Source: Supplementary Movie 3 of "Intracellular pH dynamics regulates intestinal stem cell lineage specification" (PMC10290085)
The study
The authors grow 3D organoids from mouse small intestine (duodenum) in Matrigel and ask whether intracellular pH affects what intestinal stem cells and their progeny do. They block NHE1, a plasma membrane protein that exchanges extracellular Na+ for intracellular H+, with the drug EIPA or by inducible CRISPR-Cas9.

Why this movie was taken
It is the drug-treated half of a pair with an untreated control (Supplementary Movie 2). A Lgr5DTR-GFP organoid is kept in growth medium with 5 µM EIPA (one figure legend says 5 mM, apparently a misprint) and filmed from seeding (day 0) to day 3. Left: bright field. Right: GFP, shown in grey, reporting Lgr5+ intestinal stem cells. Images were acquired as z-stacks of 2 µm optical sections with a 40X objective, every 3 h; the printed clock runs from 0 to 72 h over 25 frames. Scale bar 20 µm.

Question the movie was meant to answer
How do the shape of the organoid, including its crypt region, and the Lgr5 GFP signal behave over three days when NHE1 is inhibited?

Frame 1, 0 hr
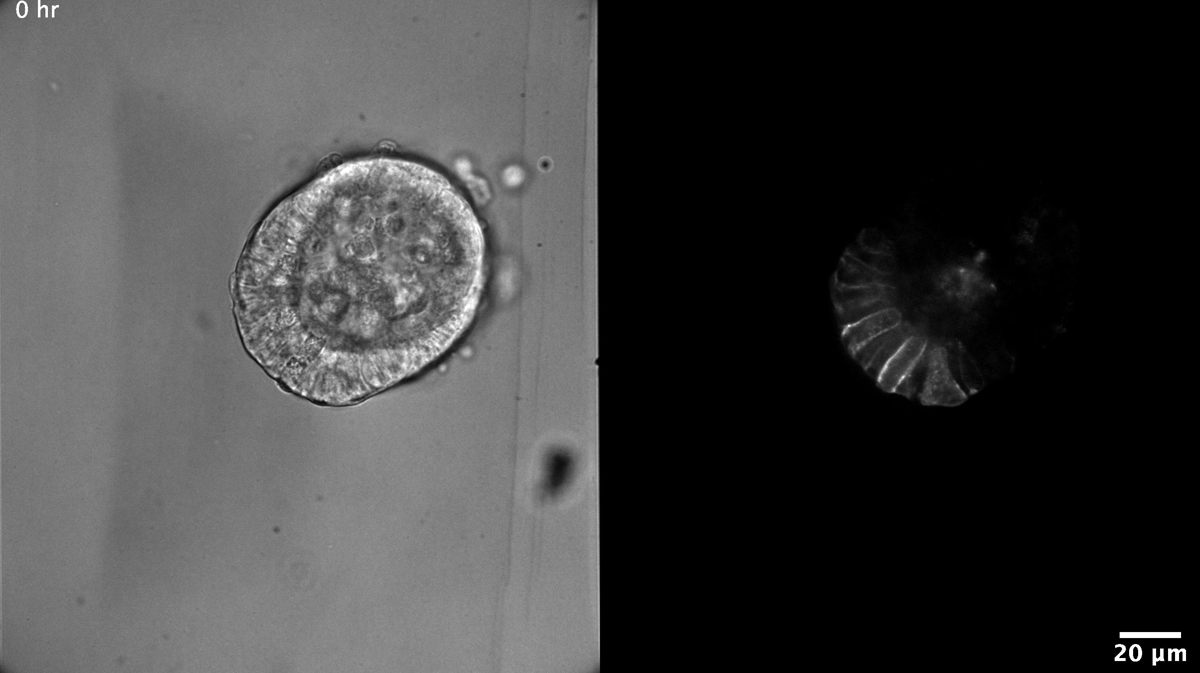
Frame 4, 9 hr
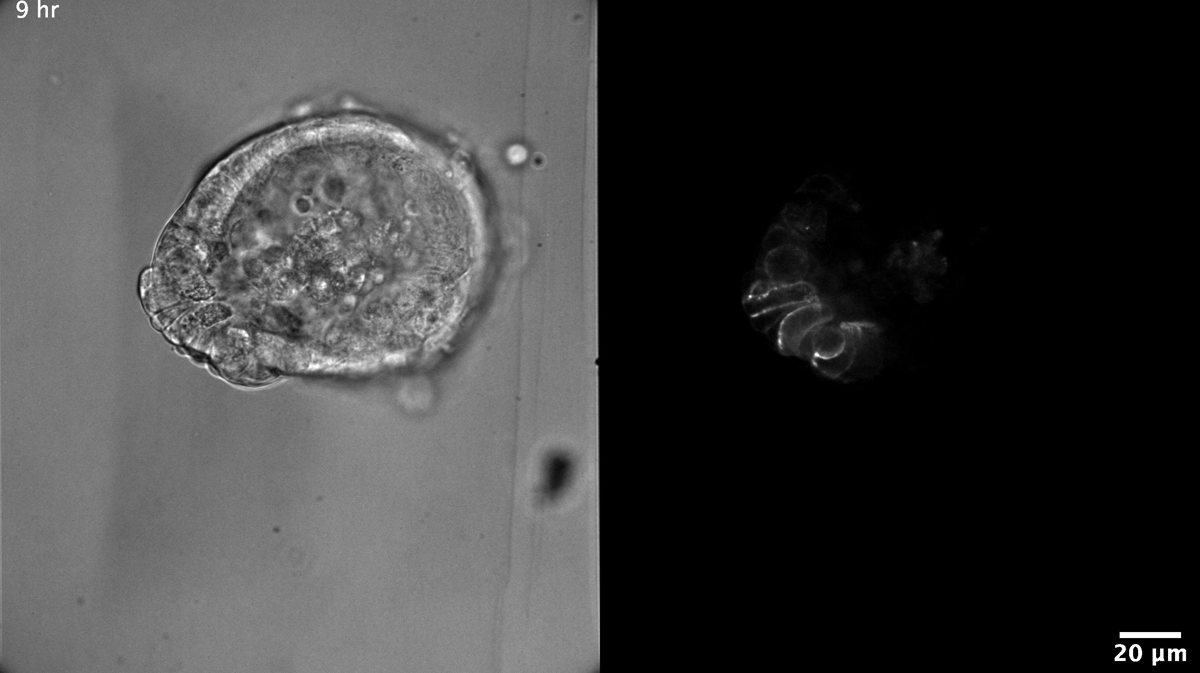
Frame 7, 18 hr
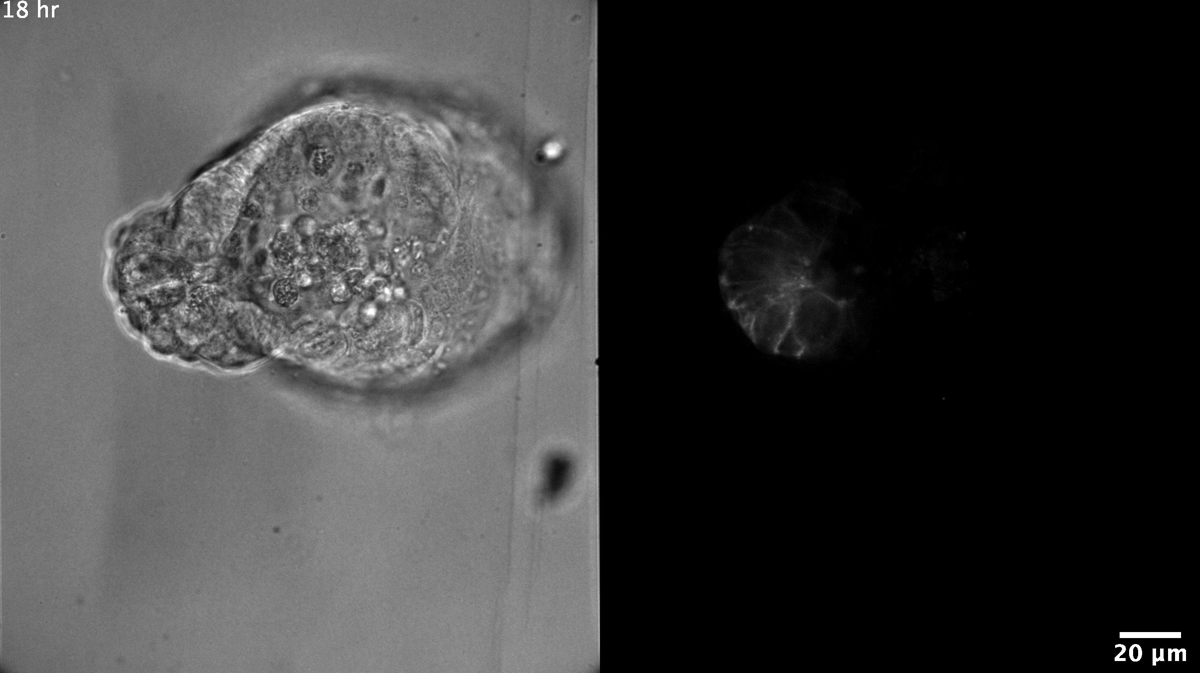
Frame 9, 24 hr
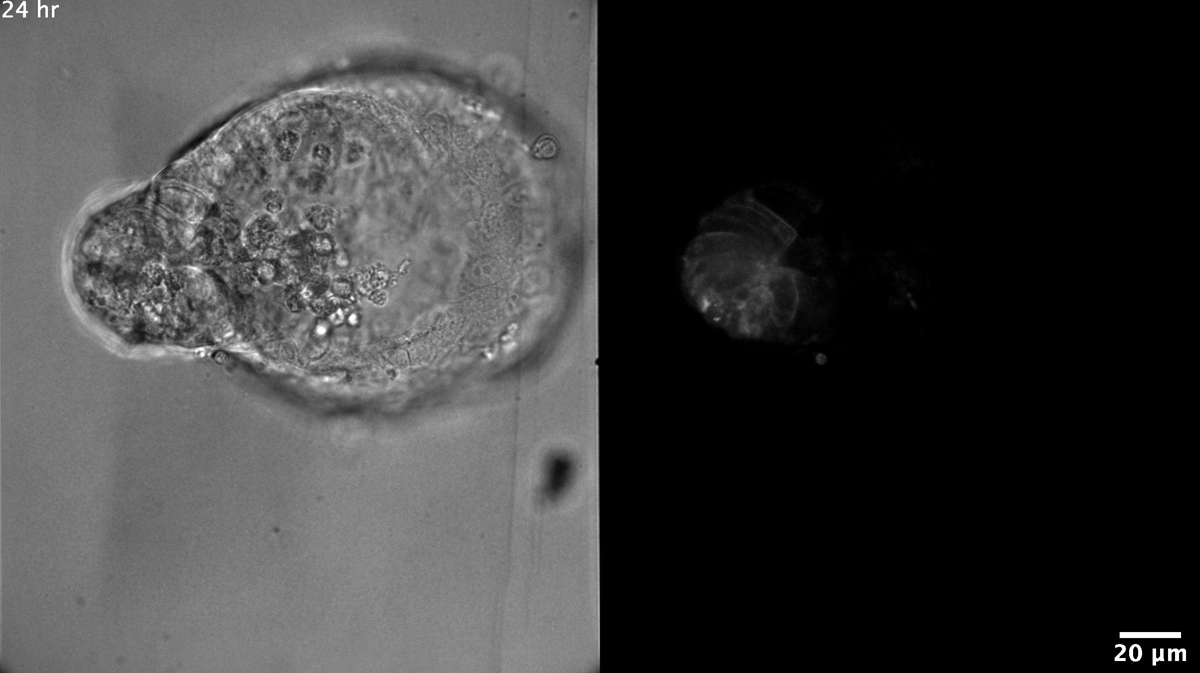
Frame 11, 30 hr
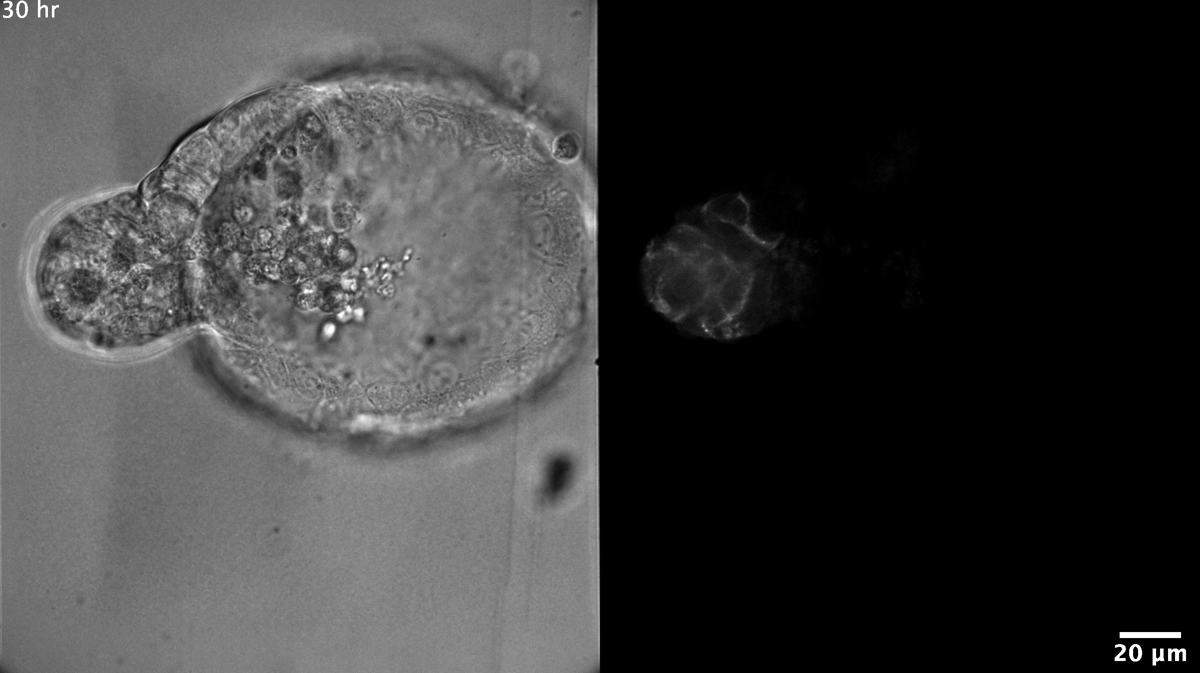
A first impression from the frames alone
Inflation continues for about 54 h while the crypt neck stays nearly as wide as the crypt. Seen: the cyst enlarges in almost every interval, its wall thins, and the crypt has wedge-shaped converging cells and side clefts but no narrow neck. The control in the notes has a thick-walled cyst and narrower necks. Known (cited in the notes, PMC11999871): early inflation can hold intestinal organoid crypts in an open, bulged state. Inference: EIPA may block closure by mechanical load from retained fluid, through NHE3, NHE2 or NHE8, separately from any pH effect in stem cells. The crypt cells do appear able to start the shape change.

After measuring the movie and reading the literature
Drug-treated organoid swells, but its neck is unremarkable
One mouse gut organoid kept in the drug EIPA balloons to about 3.5 times its starting outline area in two days, but its bud's neck is no wider relative to the bud than in the one untreated control measured until about 54 h, so the movie gives no support to the idea that fluid pressure holds the neck open, and that idea has not been tested.

The tests that would decide cause (early drainage, isoform-selective inhibitors, lumen volume over time in NHE1-silenced organoids) cannot be run on these files. What follows is one EIPA organoid against one control.

Seen: a small thick-walled cyst becomes a thin-walled balloon, from about 82x80 µm to 154x149 µm by 48 h, 3.5-fold in outline area, while the control's main cyst hardly changes (7,957 µm² at 12 h, 8,637 at 72 h). Fixed marks in the field stay still, so drift and focus do not explain it. Growth slows after about 36 h. By 60 h the cyst has lost 41% of its area and its wall has thickened again.

Also seen: the outer neck is nearly as wide as the crypt, ratio 0.91-1.06 in 18 of 18 frames from 12 to 63 h. But the control's bottom crypt reads 0.96-1.09 in 6 of 6 frames from 24 to 54 h. It reaches 0.67 at 66 h because the crypt dilates while its neck stays 43-52 µm. Movie 4's control crypt is near 0.8. A wide relative neck therefore does not distinguish drug from control before about 57 h; afterwards the two do differ, and the EIPA neck is wider in absolute terms throughout. EIPA crypt cells already converge on a narrow apical point by 12 h.

Untested: pressure and transporter. The idea is reasonable: early inflation keeps crypts bulged (PMC11999871) and 5 µM EIPA exceeds listed IC50s for NHE2, NHE3 and NHE8. Against it, clear ballooning appears in 1 of 10 EIPA-only stills that I opened, and 2 of 3 silenced organoids are thick-walled and unbudded. Added RSPO1 or WNT3A restores budding in EIPA (Fig. 9c). Two cautions weaken this. Most stills are from day 3, when this same organoid is thick-walled again, so a transient balloon would be missed; only two day-1 EIPA stills (Fig. 2e, Supp. Fig. 1a) escape that objection. And although the neck does not close when the cyst collapses (ratios 1.00, 1.06), the crypt is shedding cells and losing GFP then.

The authors report that EIPA crypts lacked a clear neck and that buds were not retained; Fig. 2a shows the balloon, but my searches found no comment on it. I found no report of EIPA swelling enteroids in open titles and abstracts.

Inference, about 60%: the swelling is incidental or secondary to the budding failure. What is left as new is one EIPA organoid that balloons and collapses, of uncertain cause and frequency.

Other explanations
A) Retained fluid mechanically blocks closure via NHE3/NHE2/NHE8 (first reader), about 13%. FOR: early inflation keeps crypts bulged (PMC11999871); 5 µM EIPA exceeds listed IC50s for NHE2 (0.079), NHE8 (<1) and NHE3 (3.3 µM); this organoid inflates from the first hours. AGAINST: relative neck not wider than control to 54 h; two day-1 EIPA stills are not ballooned; nhe2 knockout mice have normal jejunal fluid absorption. No pressure, fluid or isoform data.
B) Organoid-to-organoid variation: one sealed cyst swells, then ruptures or leaks. About 35% as the cause of the swelling (compatible with the best reading). FOR: 1 of 10 EIPA stills ballooned; control crypts also dilate after 54 h. AGAINST: no control main cyst is thin-walled (but only 2 control organoids followed); stills are mostly late.
C) NHE1-independent EIPA toxicity in the late collapse, about 15%. FOR: such toxicity in cancer spheroids (PMC7118118). AGAINST: propidium iodide is luminal, not epithelial, in the one EIPA example (Supp. 1b); budding resumes after washout.
D) Focus or framing artefact, below 5% for inflation: fixed marks stay still while the outline grows. Clipping limits neck values from 33 h.

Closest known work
Nearest, opened: PMC11999871. Same: lumen inflation and open versus closed crypts in intestinal organoids; early inflation (PGE) impairs long-term budding, late inflation leaves budded crypts unchanged; a 60% lumen volume fall suffices for fast budding. Differs: no NHE inhibitor in the passages read; it measures opening angle and volume. Left as new: only that one EIPA organoid balloons and then collapses. PMC9159811 (opened): isoform sensitivities to EIPA and fluid absorption; no EIPA-driven organoid swelling in the passages read. PMC7118118 (opened): NHE1-independent EIPA toxicity in spheroids. PMC12164025: abstract only. PMC7611267 (Yang 2021): not available.

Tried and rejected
Automatic ellipse fits of the cyst (residuals 3-9 px; frames 18-19 from convex hulls of bad masks) and an automatic neck search over axis angles (inconsistent axes, e.g. 108 µm 'crypts') were replaced by snapped hand landmarks with jitter. Where its axis was sensible the automatic search gave EIPA 0.92-0.99 for most frames, lowest 0.85 at 42 h; control 0.90-0.95 at 42-54 h and 0.70 at 66 h, but 0.95 at 72 h, a failure on a clipped crypt. Wall thickness over time not measured (defocus). The 57-60 h collapse and the day-3 stills were rejected as clean tests of the pressure idea. Searches for EIPA or NHE-inhibitor swelling of enteroids found no direct report (titles and abstracts only).

